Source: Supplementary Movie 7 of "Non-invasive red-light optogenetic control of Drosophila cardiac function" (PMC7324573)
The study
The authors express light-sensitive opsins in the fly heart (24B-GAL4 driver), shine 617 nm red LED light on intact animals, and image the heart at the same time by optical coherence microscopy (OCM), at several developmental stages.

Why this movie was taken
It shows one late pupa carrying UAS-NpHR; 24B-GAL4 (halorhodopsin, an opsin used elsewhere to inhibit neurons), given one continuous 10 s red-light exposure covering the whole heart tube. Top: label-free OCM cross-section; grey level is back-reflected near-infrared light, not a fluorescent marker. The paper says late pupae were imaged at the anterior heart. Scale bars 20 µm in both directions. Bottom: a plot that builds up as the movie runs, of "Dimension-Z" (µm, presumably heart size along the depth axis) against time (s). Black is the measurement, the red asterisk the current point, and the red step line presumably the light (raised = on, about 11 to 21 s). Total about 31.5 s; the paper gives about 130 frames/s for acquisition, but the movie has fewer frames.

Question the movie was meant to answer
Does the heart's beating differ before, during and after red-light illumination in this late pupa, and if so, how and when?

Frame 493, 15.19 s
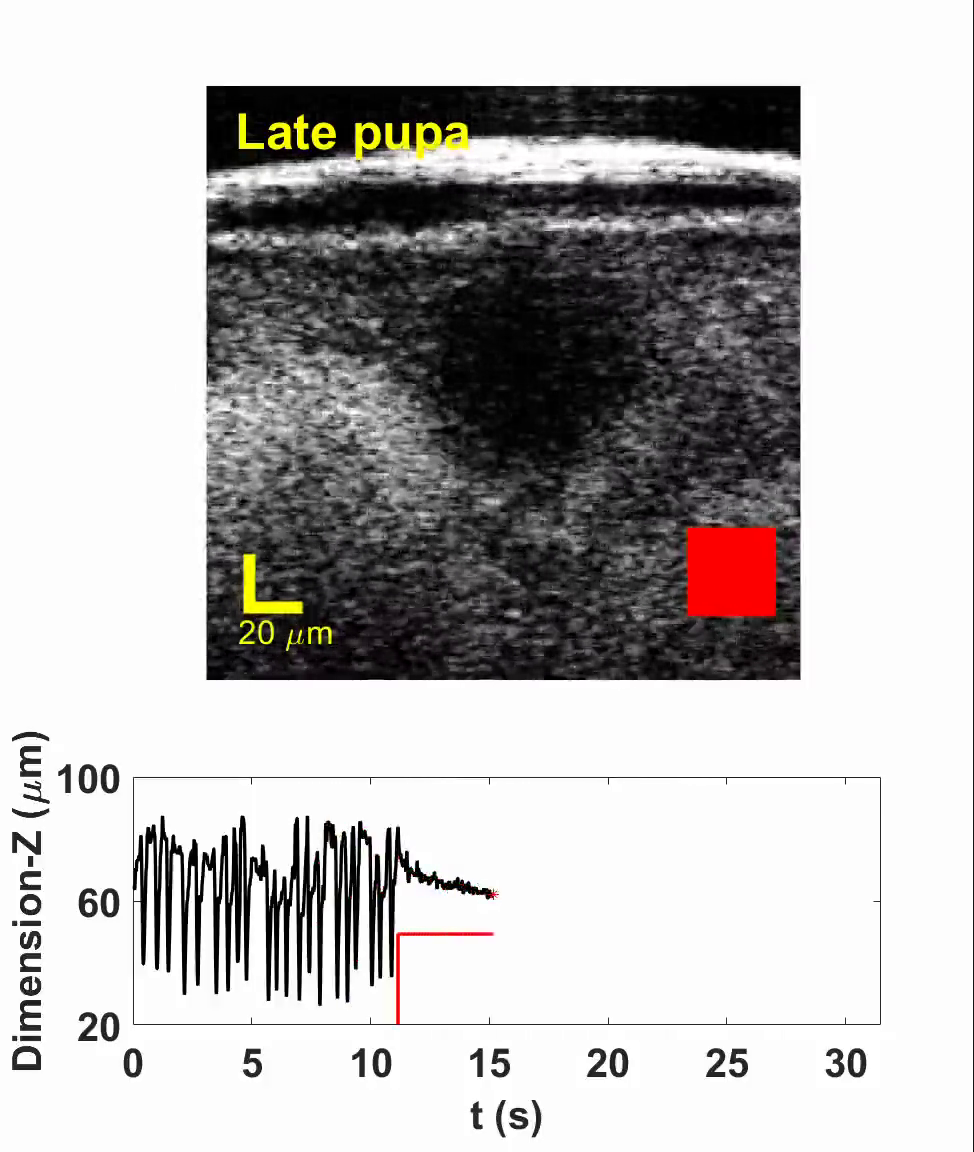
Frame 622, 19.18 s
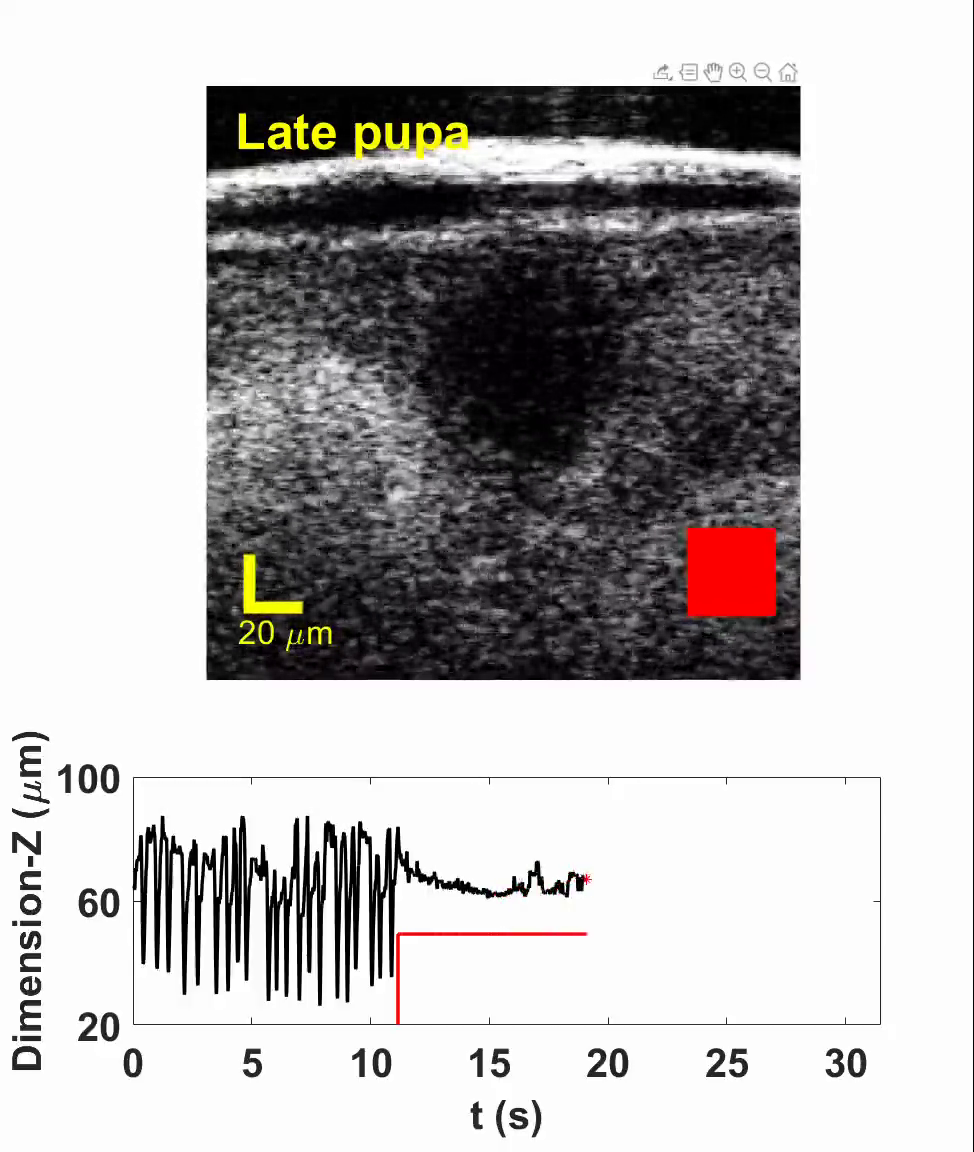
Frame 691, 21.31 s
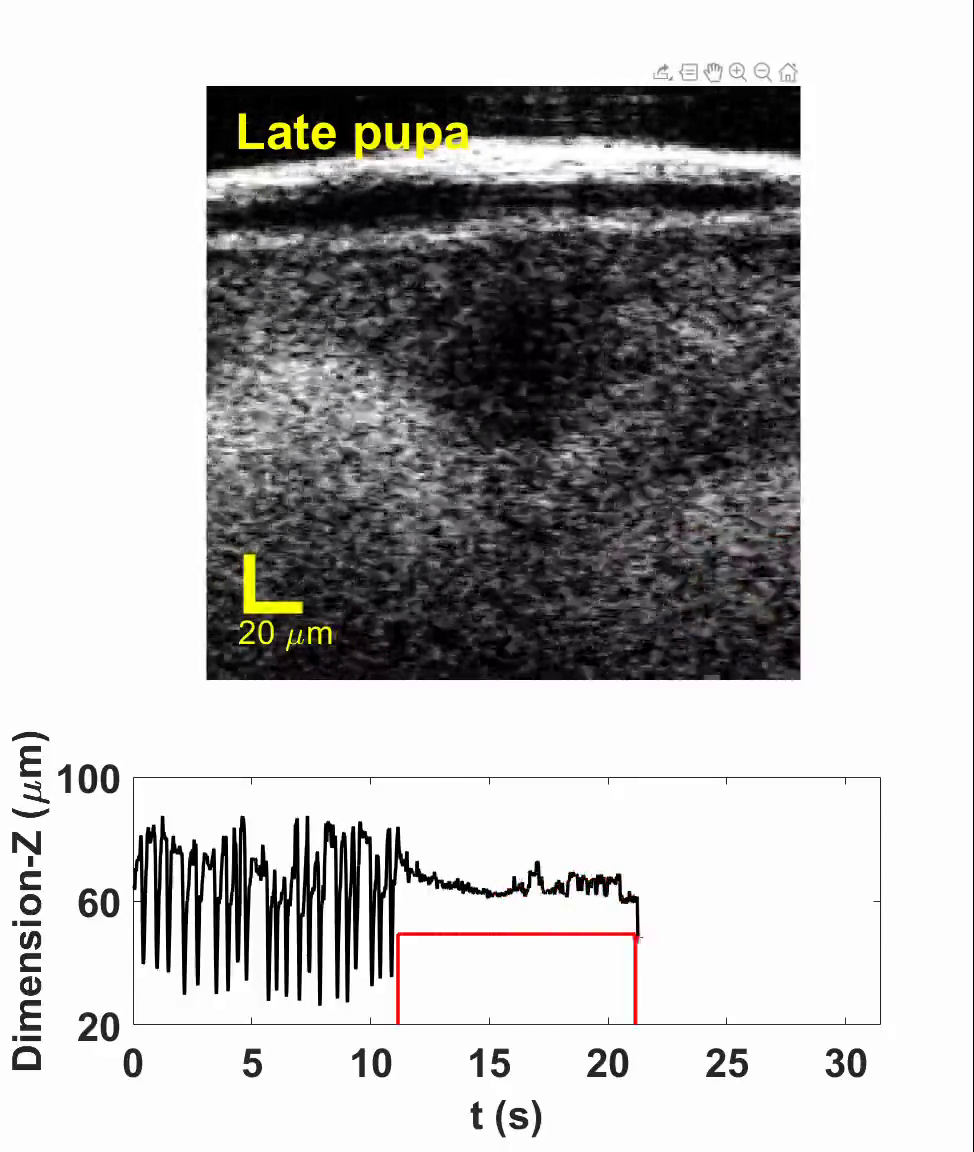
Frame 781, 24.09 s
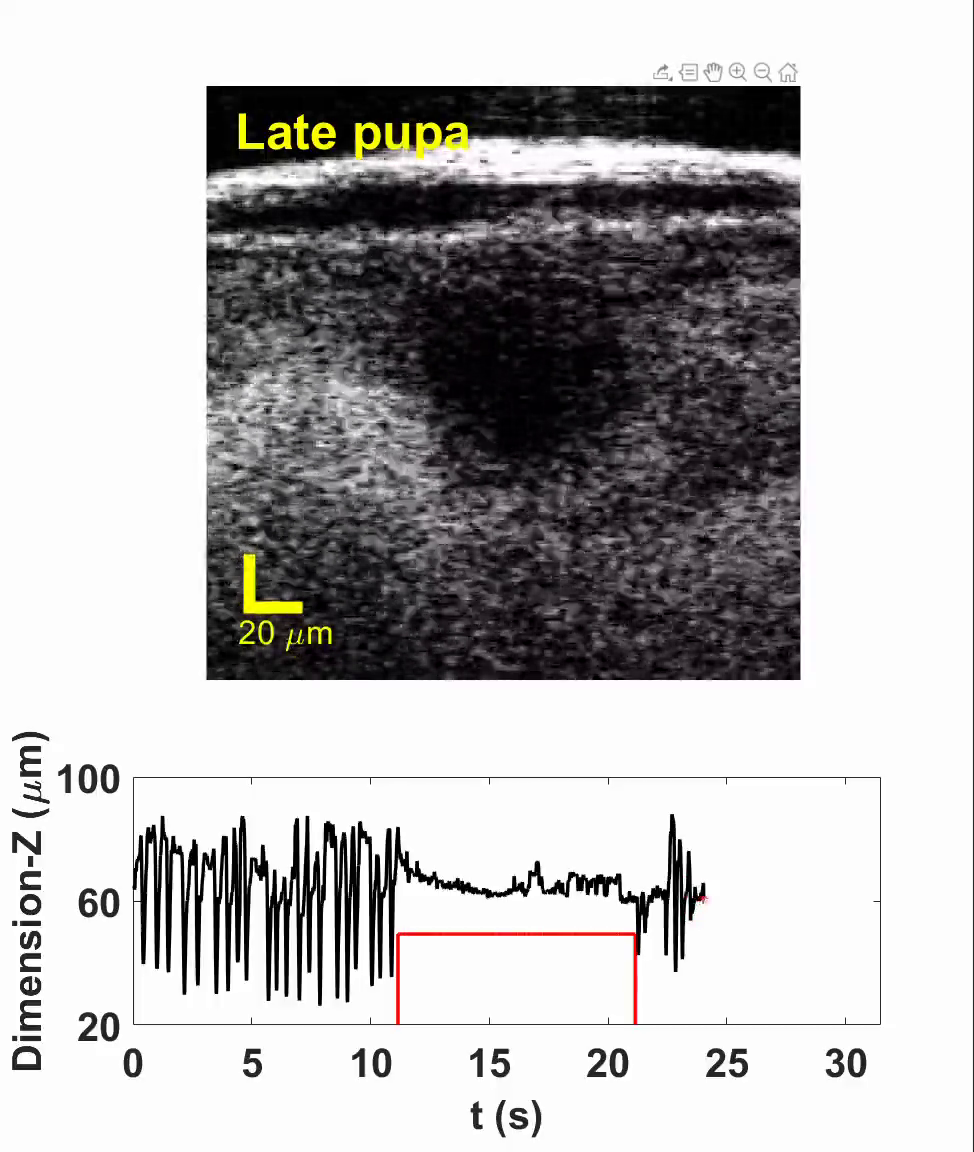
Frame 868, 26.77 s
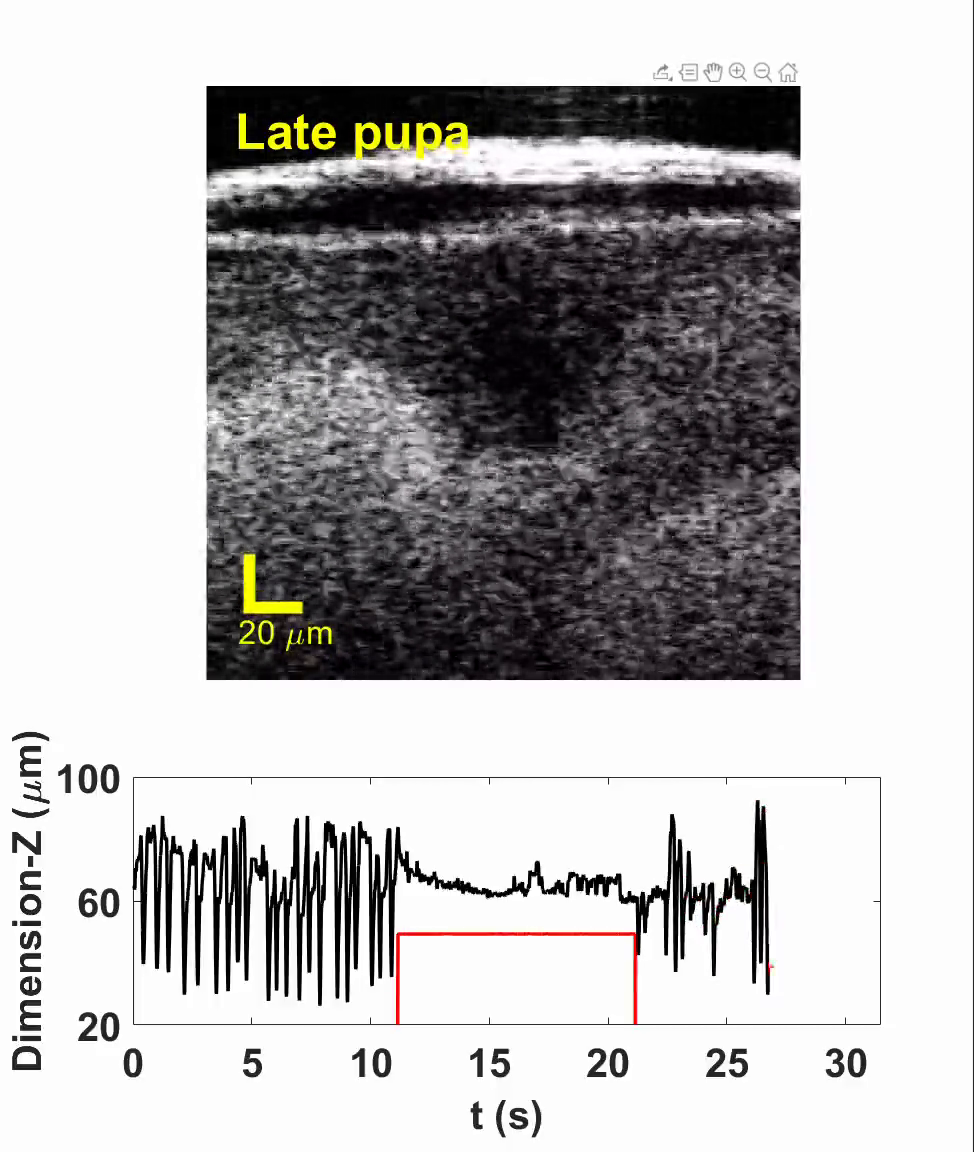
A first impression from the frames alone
The first contraction follows light-off by about 0.1 s, sooner than any unlit beat interval. Seen: the lumen stays open to the end of the light step (about 21.15-21.2 s) and is sharply narrowed at 21.31 s, with plotted depth falling from about 60 to 48 µm. The shortest unlit interval is about 0.35 s. A pacemaker restarting its normal cycle should take longer. Known from neurons: release from halorhodopsin can trigger rebound firing. Inference: calcium channels freed from inactivation, Ih, or accumulated chloride may make this heart fire on release. If so, the light sets the phase of the restart as well as removing a block. Alternatively, the pacemaker was already close to threshold because the pump current had declined.

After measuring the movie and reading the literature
Stopped fly heart squeezes promptly when light ends
In 12 of 14 switch-offs filmed in six recordings, a fly heart held still by red light began moving into its next squeeze within about 0.16 s of the light ending, usually sooner than its usual gap between beats, but why it does so is untested.

First, what is missing: no voltage, no channel mutants, no opsin-free latency and no randomised light-off times. Cause and mechanism are therefore untested.

Red light on a halorhodopsin-expressing heart should pump chloride into the muscle and hold the tube relaxed. Does the end of light only remove a block, or time the next beat?

In the main movie the lumen is open through the last lit frame and the first dark one, then sharply narrowed one decoded frame later, within 0.12 s of light-off. No beat was detected during light; pre-light intervals had a minimum of 0.31 s and a median of 0.49 s. The trace's dip just before light-off is a plotting error. The observation is real, but this one event would occur by chance about one time in four.

It repeats. Prompt onset followed 12 of 14 light-offs, in four of six recordings: this pupa, an early pupa after 10 s, a late pupa at five of five (0.12-0.14 s) and a larva at five of five (0.02-0.05 s). In the larva, frames around one light-off show a sideways squeeze with the tube bulging in depth. Pulses under one second suffice, so slow chloride loading is not needed for the first beat.

Several results count against a strong claim. The early pupa given 1 s squeezed only after 0.28-0.57 s, and the 20 s recording changes shape in its last lit frame and is too coarse to time. In the paced late pupa, 59% of unlit open periods are as short as the light-off delay. Train beats are not independent, and light-on and light-off repeat together. Counting one event per recording, the product of chances is 0.033 for the three pupae, which is suggestive only; the much smaller value from a check should not be used.

The best reading is that light-off sets the time of the restart beat (0.75). Passive release of a ready pacemaker (0.45) is more likely than active rebound (0.25).

The paper says the heartbeat 'immediately restarted' and plots one contraction per dark gap; its recovery analysis concerns later heart rate, and the adult heart resumes during light. Larval heart recordings elsewhere report beats returning on removal of light, and light-off contraction by rebound is described for fly motor neurons. What is left as new is the measured delay: a modest addition to something already visible in the source figures.

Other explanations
(a) Passive release of a ready pacemaker, no rebound current: 0.45. For: 59% of Movie 10 open periods are as short; the shallow first squeeze in main. Against: larval onset 0.02-0.05 s against a 0.24 s median interval. (b) Active rebound: 0.25. For: shortest latencies; fast beats after 10 s in Movie 6 (about 0.25-0.31 s against 0.49 s). Against: no channel or voltage test, Movie 11's late squeeze, no fast beating after light in main. (c) Chloride loading: 0.05. The paper's overshoot grows with arrest time, but 0.7-0.9 s pulses already give prompt beats (different animals, so not a dose test). (d) Beat timed by a hidden clock or by light-on rather than light-off: 0.15. Within trains light-on and light-off repeat together at about 1 s, so they cannot be separated; only two single 10 s trials speak against it, each with a chance of 0.2-0.3. (e) Light-indicator or frame-tagging error: 0.05; would shift delays, not lock them. (f) Light or heat acting without opsin: 0.03; wild-type M-modes keep beating in light. (g) Inhibition failing before light-off: 0.02; no beats in light in main or Movies 6, 8, 10, but possible in Movie 15, and the adult NpHR heart resumes during light.

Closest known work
PMC7324573 (source, opened): prompt restart and one beat per dark gap stated and plotted; latency, jitter and mechanism not. PMC6789470 (opened, keyword passages; larval Drosophila heart, eNpHR, same driver): beats stop in yellow light and 'begin beating again upon removal of the light', with intracellular recordings; I saw no first-beat latency. PMC3247229 (Inada 2011, opened, keyword passages): light-off after eNpHR in motor neurons gives rapid whole-body contraction, attributed to post-inhibitory rebound; neurons, not heart. PMC6029800 (opened, passages): discusses rebound and T-type de-inactivation in fly motor neurons. PMC8733579 (opened, passages): zebrafish NpHR arrest and pacemaker mapping; no light-off latency seen. PMC5024162, PMC6304430, PMC6491897: abstract openings only. What is left as new: only the measured first-beat delay and its comparison with unlit intervals.

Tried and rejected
Early contraction before light-off in main: the plotted dip is not in the pixels. A larval dark-area measure did not follow the beats, because lumen and surroundings are both dark, so larval timing rests on frame-to-frame motion plus frames of one event, where the tube narrows sideways while bulging in depth; this is why the plotted depth first rises. Separating time-lock to light-on, light-off or previous beat in trains: not possible. Movies 11 and 15 as a test of latency against exposure: sampling too coarse; Movie 11 first widens, then squeezes at 0.28-0.57 s. The joint chance of 6e-7 is withdrawn for the per-recording figures of a check. Eight literature searches found no first-beat latency after halorhodopsin in a heart.

